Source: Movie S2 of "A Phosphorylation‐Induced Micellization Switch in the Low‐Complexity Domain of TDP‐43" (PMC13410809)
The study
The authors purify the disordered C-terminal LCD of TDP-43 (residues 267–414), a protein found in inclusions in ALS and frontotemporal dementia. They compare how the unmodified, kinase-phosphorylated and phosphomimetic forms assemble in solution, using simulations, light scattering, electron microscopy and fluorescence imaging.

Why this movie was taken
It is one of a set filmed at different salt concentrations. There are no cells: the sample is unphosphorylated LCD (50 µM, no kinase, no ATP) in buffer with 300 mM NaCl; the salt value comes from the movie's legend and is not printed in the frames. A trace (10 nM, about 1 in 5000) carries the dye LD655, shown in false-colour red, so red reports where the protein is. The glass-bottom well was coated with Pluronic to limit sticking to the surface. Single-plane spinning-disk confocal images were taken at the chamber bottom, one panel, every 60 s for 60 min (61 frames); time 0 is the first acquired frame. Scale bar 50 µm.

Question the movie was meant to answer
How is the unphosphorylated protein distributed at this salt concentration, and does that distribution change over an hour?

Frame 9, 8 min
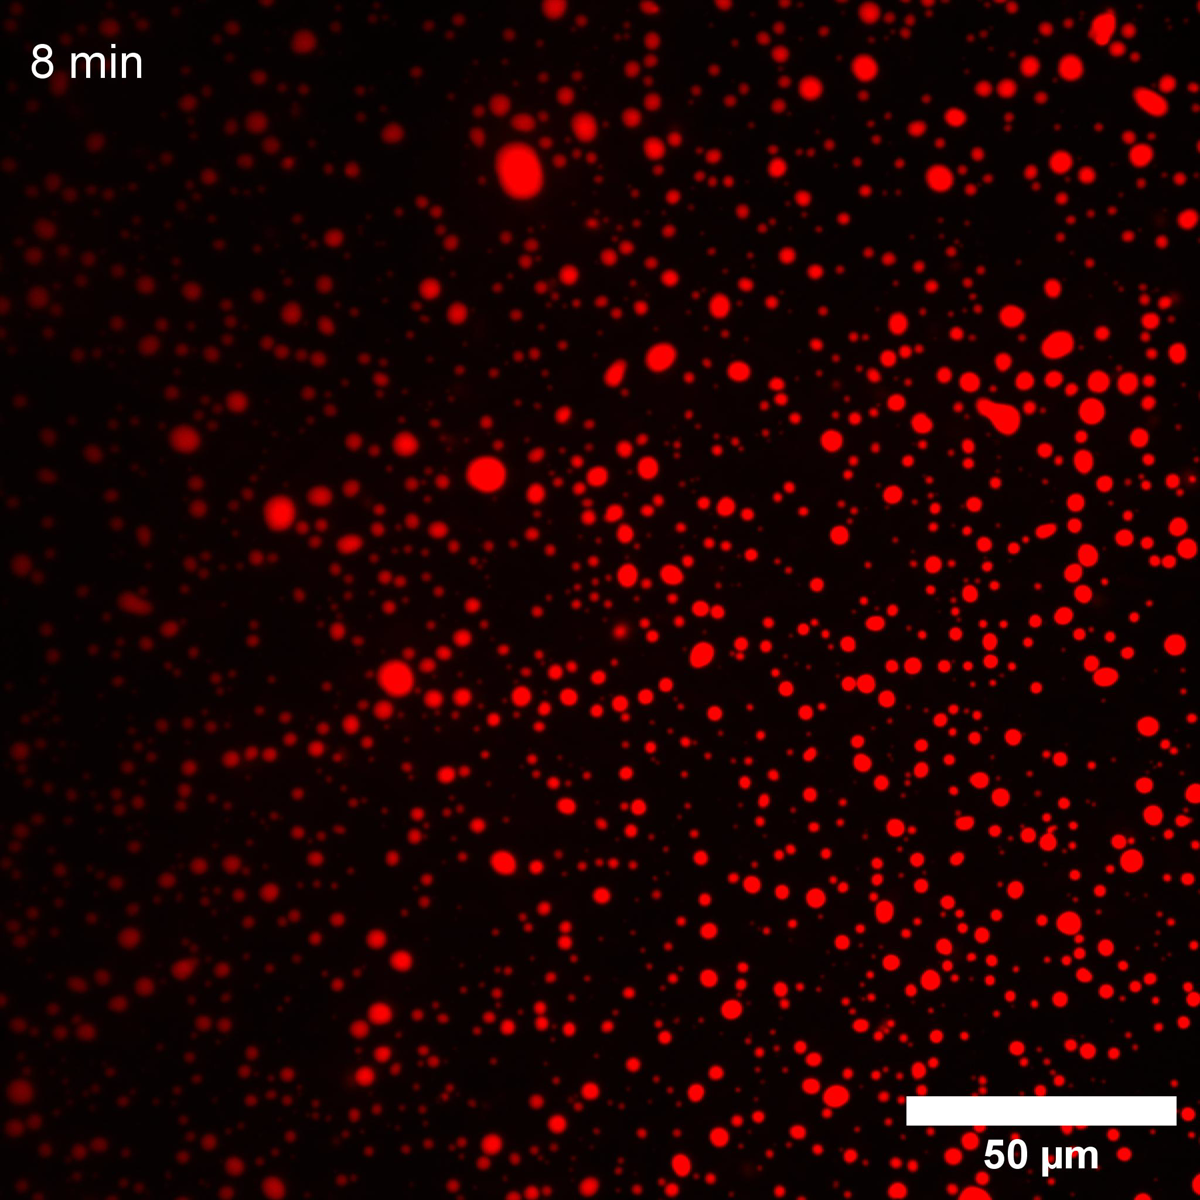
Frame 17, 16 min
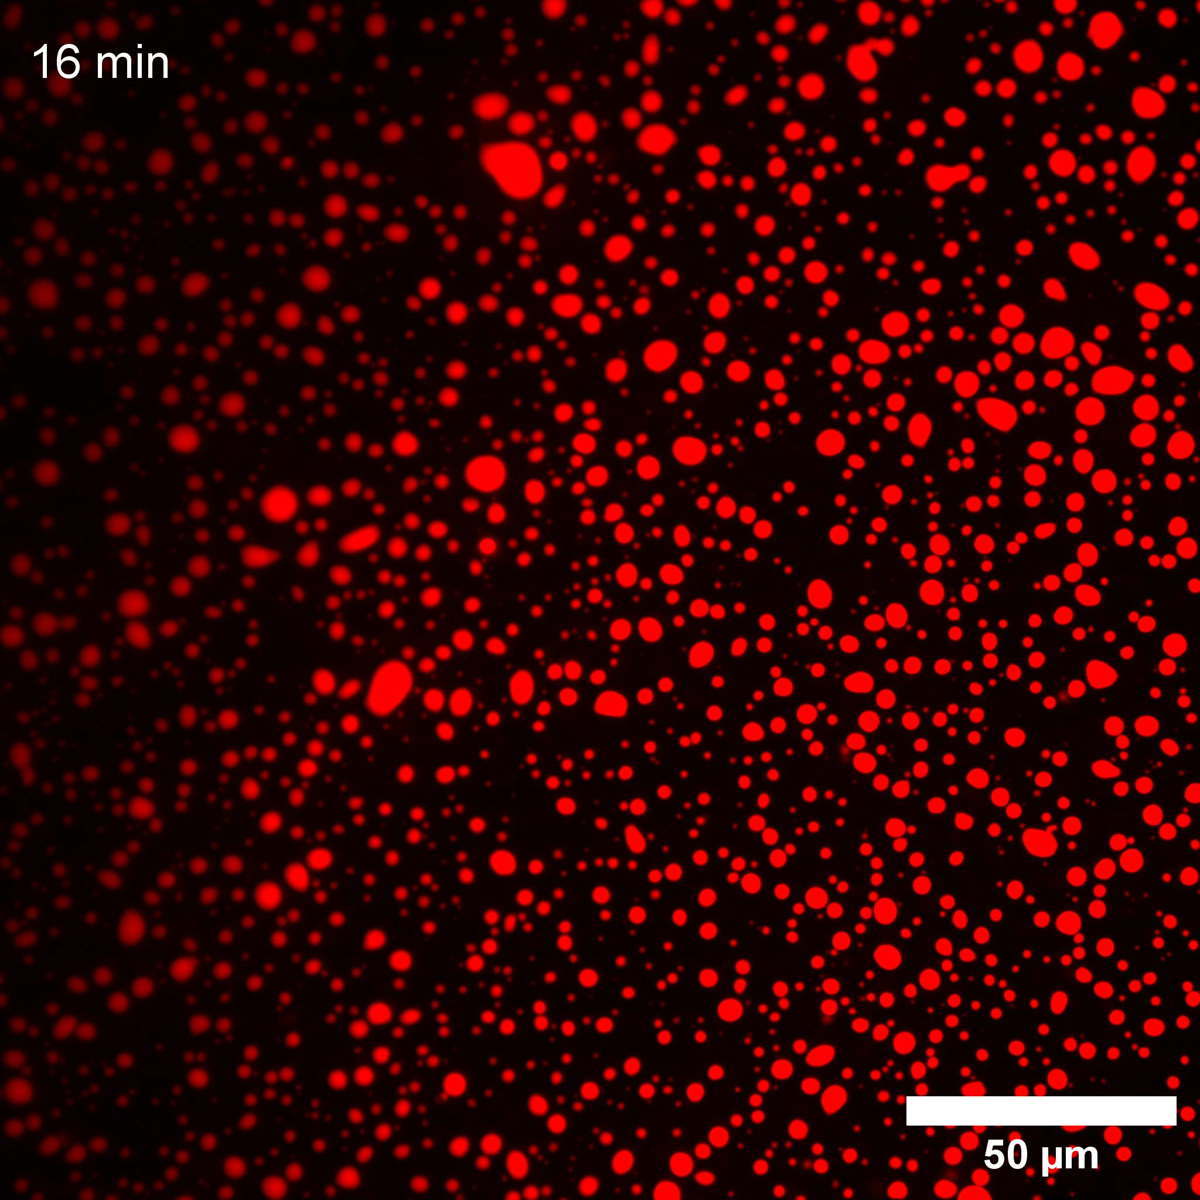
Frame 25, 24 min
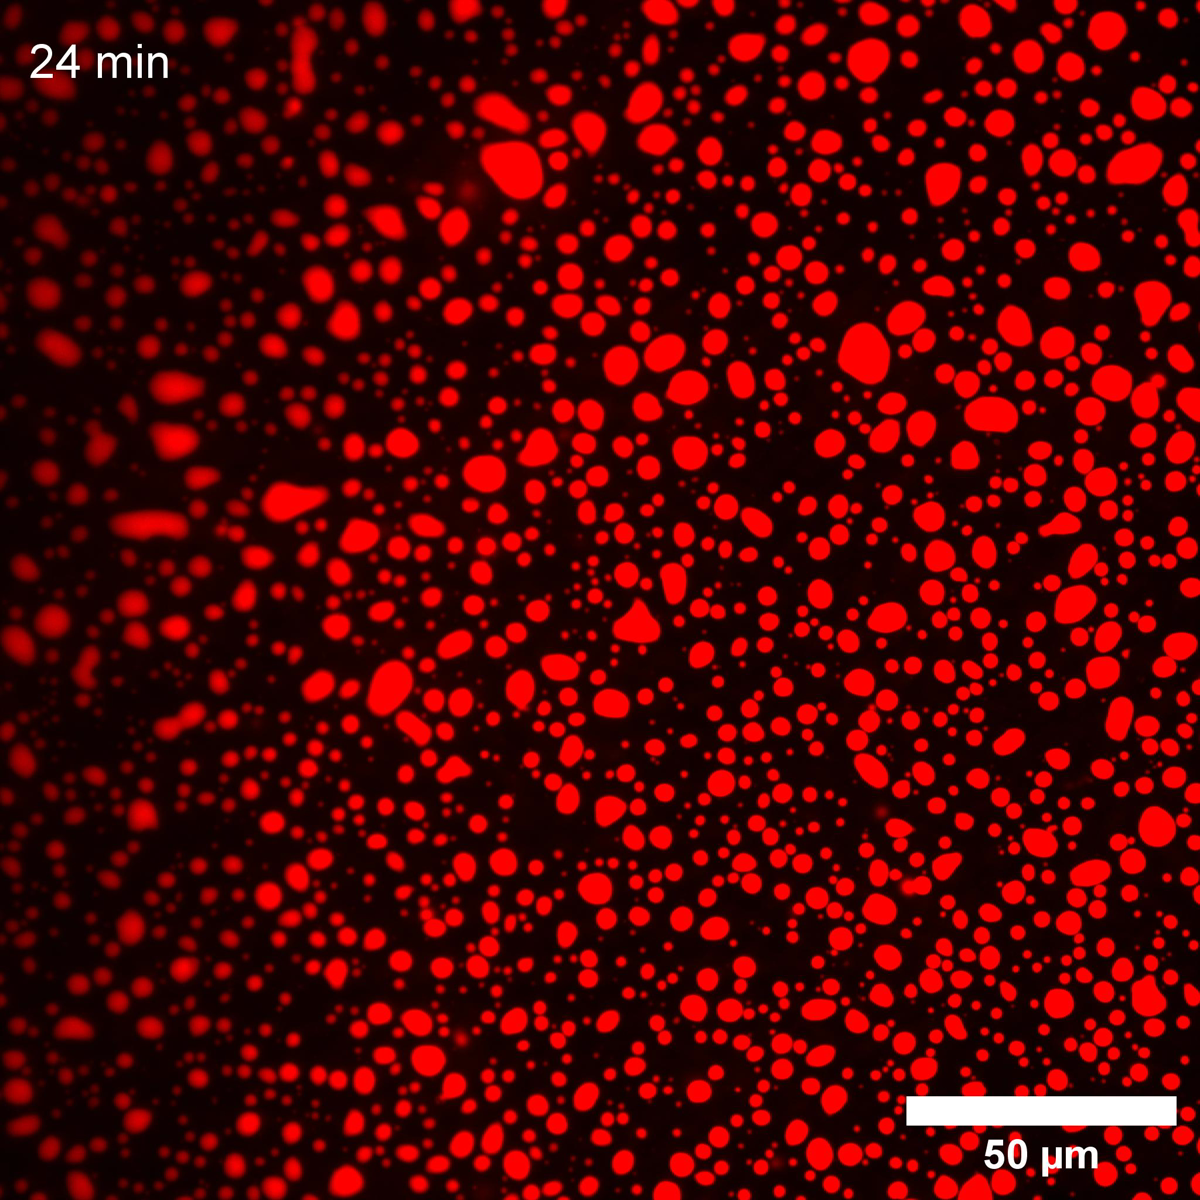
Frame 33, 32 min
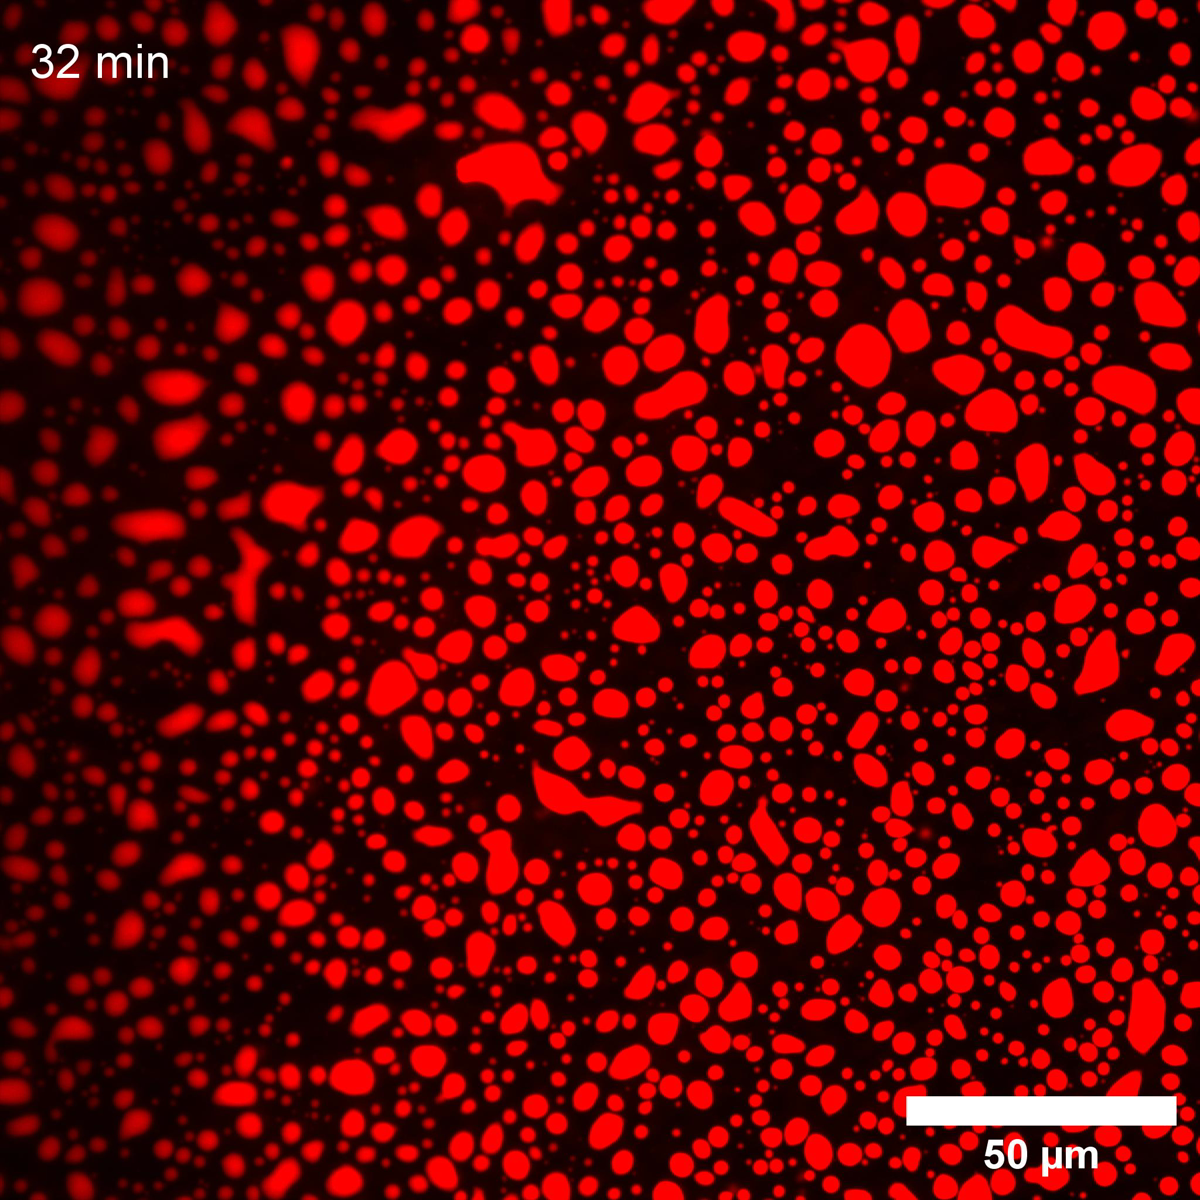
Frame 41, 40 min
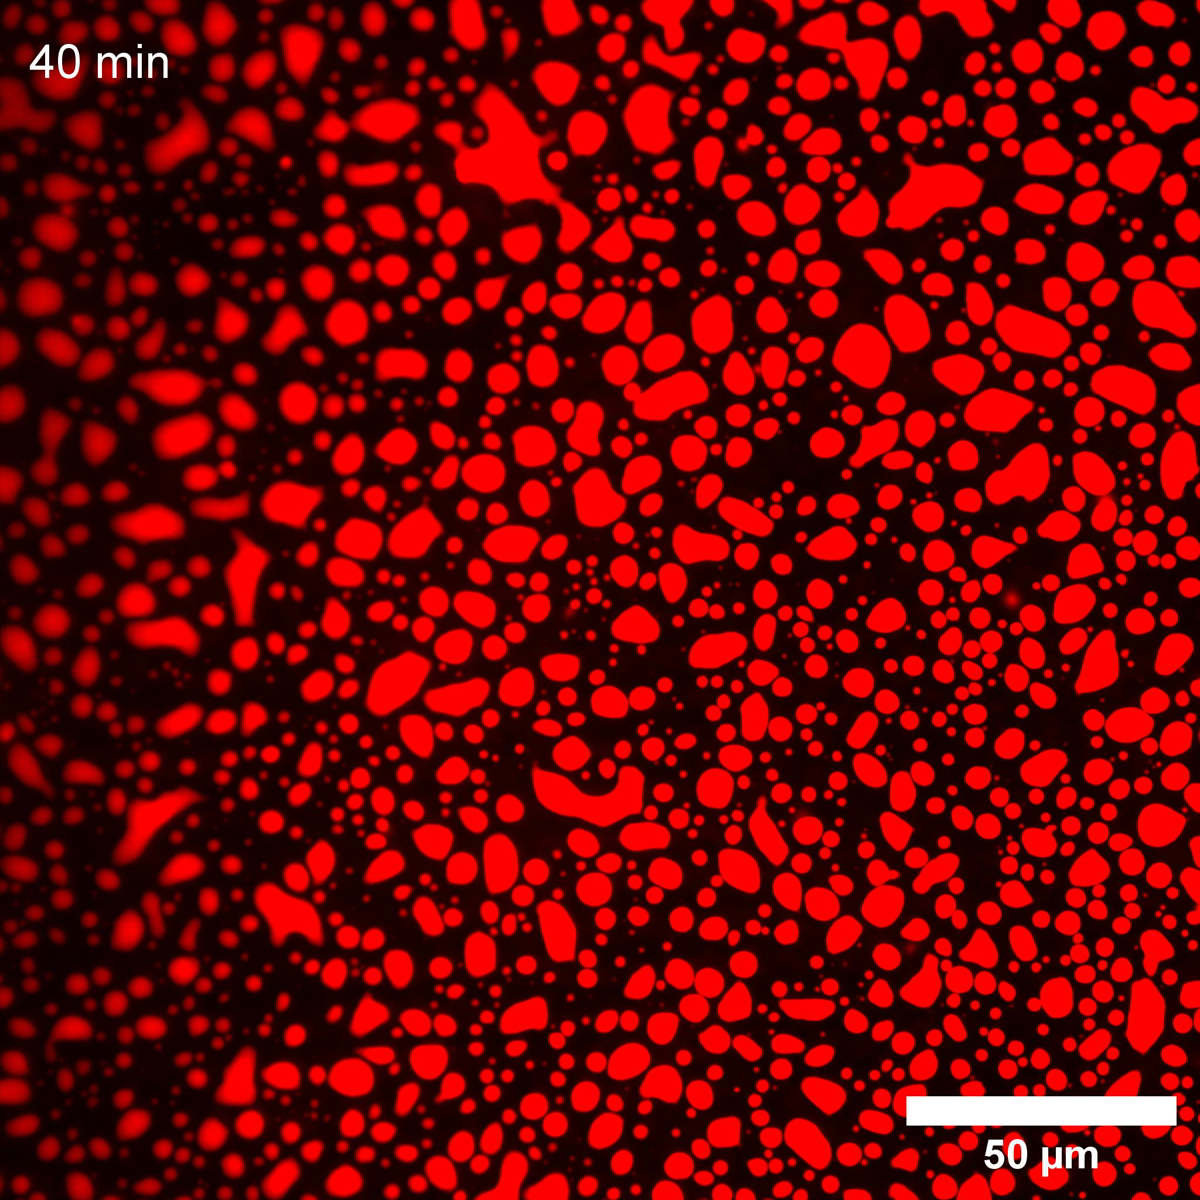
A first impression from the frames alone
Incomplete relaxation varies from event to event rather than simply increasing with time. The 8 min teardrop already stalls as an oval, a tail is absorbed completely by 23-24 min, and some pairs still smooth within two minutes at 45-47 min. A simple hardening clock predicts fast early and slow late relaxation, which this sequence does not show. What decides the outcome may be site, body thickness, or how recently the partner landed. The last is a specific untested idea: freshly settled material may flow while long-resident footprints stay fixed.

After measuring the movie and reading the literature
Merging protein drops round up less over time
In one movie, drops of the TDP-43 fragment that merged on the chamber floor rounded up almost fully in the first 15 minutes (8 merges) but only about 40 to 55 percent after 45 minutes (22 to 26 merges); drop size also mattered, individual merges varied widely, and the cause was not tested.

Not testable here: bleaching recovery, drop height and replicate fields are absent and the display is saturated, so no cause is established.

The reader saw that merged TDP-43 condensates stop short of a circle and argued that outcome depends on the event, perhaps on freshly landed material, rather than the clock. The early events are real: the frame-9 teardrop relaxes for a minute, then creeps as an oval, and the tail of frames 22-24 is absorbed. The 45-47 min products in the region I inspected smooth but stay elongated. One late merge rounds fully at frames 51-53, beside a stalled one.

I measured how much of the parents' joint elongation disappears within three minutes. Many apparent merges were blurred contact, so I kept those with an open neck: 79 of 153 at one threshold, 83 of 133 at another. Median relaxation falls from 0.93 (8 and 4 merges) in the first 15 min to 0.38 (22) or 0.54 (26) after 45 min. The rank correlation with clock, -0.62 and -0.69, survives size matching and appears within the first minute after merging. So the reader's claim that no slowing with time is seen is wrong. But size contributes too, about half the rank variance is unexplained, and the event-to-event scatter is genuine.

Several results cut the other way. Past 30 min, at the lower threshold, clock is no longer significant. Counting only shape change after the first merged frame, clock is not significant in any model, and at 500 mM the age of the older site is. Clock, crowding and resident age rise together. At 150 mM the decline is weak and vanishes with size matching.

Freshness is unresolved. Residence correlates with outcome by itself in some sets, but in none once clock and size are included. A fresh-landing term is absent at 300 and 500 mM and weakly present at 150 mM (p=0.043, uncorrected). Truly fresh late partners are few.

Floor pinning or a yield stress, joined by ageing, is my inference. Most products stay non-circular at 10 min and covered floor is rarely vacated at 300 mM. However, shapes keep creeping, and recession does not fall at 150 mM.

The source text reports coalescence and maturation and did no quantitative image analysis; Figure 3d could not be opened. Arrested merging of ageing condensates is known from simulation, mixed states within one sample from Dhh1, and stuck drops for this domain. This is a new case of a known behaviour, of modest interest.

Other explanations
1. Fresh material flows, old footprints stay (reader's idea): unresolved, about 20%. For: opposite neighbours at frames 50-53 (1 pair); univariate links of shorter partner residence with better relaxation (S2 threshold 200 birth -0.44, p<0.0001; time since last disturbance -0.24, p=0.03 and -0.28, p=0.01; S1 birth -0.36, p=0.03); before 30 min in S2 at threshold 110, partners <=10 min old 0.92 (n=19) vs 0.79 (n=12), p=0.033; S1 fresh term +0.31, p=0.043 uncorrected; S1 late size-limited 0.75 (n=12) vs 0.41 (n=9); S2 threshold 110 late 0.33 (n=13) vs 0.18 (n=10); S3 site age -0.38, p=0.02. Against: none of the residence terms is significant with clock and size included, in 5 models over 3 movies; fresh term 0.00 and -0.04 in S2, -0.08 in S3; S3 late fresh 0.39 (n=13) vs 0.56 (n=10); after 30 min partners <=3 min old 0.10 (n=9) vs 0.44 (n=39), p=0.004, opposite to prediction but several of the nine are mistracked; threshold 200: 0.66 (n=4) vs 0.62, p=0.76.
2. Crowding: about 15% as main cause in S2. For: rho -0.56 and -0.64 (S3 -0.58). Against: S1 crowd rho 0.11, p=0.52, but the S1 clock effect is itself weak.
3. Threshold/saturation artefact: a real contaminant, above all in S3 (15-25 min: 0.37 at threshold 110, 0.90 at 200). S2 trend survives both thresholds and neck test.
4. Size: contributes; size-matched decline remains in S2 and S3, not in S1.
5. Position/focus: x not significant in any of 5 models; y is significant in two (S2 threshold 110 -0.22, p=0.01; S3 threshold 200 -0.27, p=0.03), so some site effect is not excluded.

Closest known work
Nearest opened: PMC8924231, simulations in which strengthening faster than fusion gives aspherical arrested condensates. Same: ageing against coalescence sets shape. Differs: no floor, not this protein fragment.
PMC9156751 (opened): Dhh1 condensates of one sample span liquid to arrested, ageing over days. Same: heterogeneity plus ageing. Differs: protein, method, time scale.
PMC9741235 (opened): TDP-43 LCD droplets <1 um stick but stay separate; fusion forced by tweezers. Same domain; no time course of relaxation in the passages read.
PMC10586374 (abstract only): low-tension condensates wet common surfaces. PMC8784639 (abstract only): TDP-43 CTD droplets age, by Raman. PMC10996529: opened, no keyword matched.
Left as new: only the measured within-hour decline of rounding for this domain on a Pluronic-treated floor.

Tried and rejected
All thresholded merges (n=153 in S2) exaggerated the stall because touching neighbours were counted; neck criterion added. Class medians suggested landings relax better, but landings are smaller; fresh term vanished in S2 and S3 after size, clock and initial shape, not in S1. Thickness from brightness: impossible, saturated. Nine late fresh-partner merges inspected, partly mistracked, not used alone. Field-wide recession as a pinning clock: inconsistent across salts. One run gave no output and was redone.

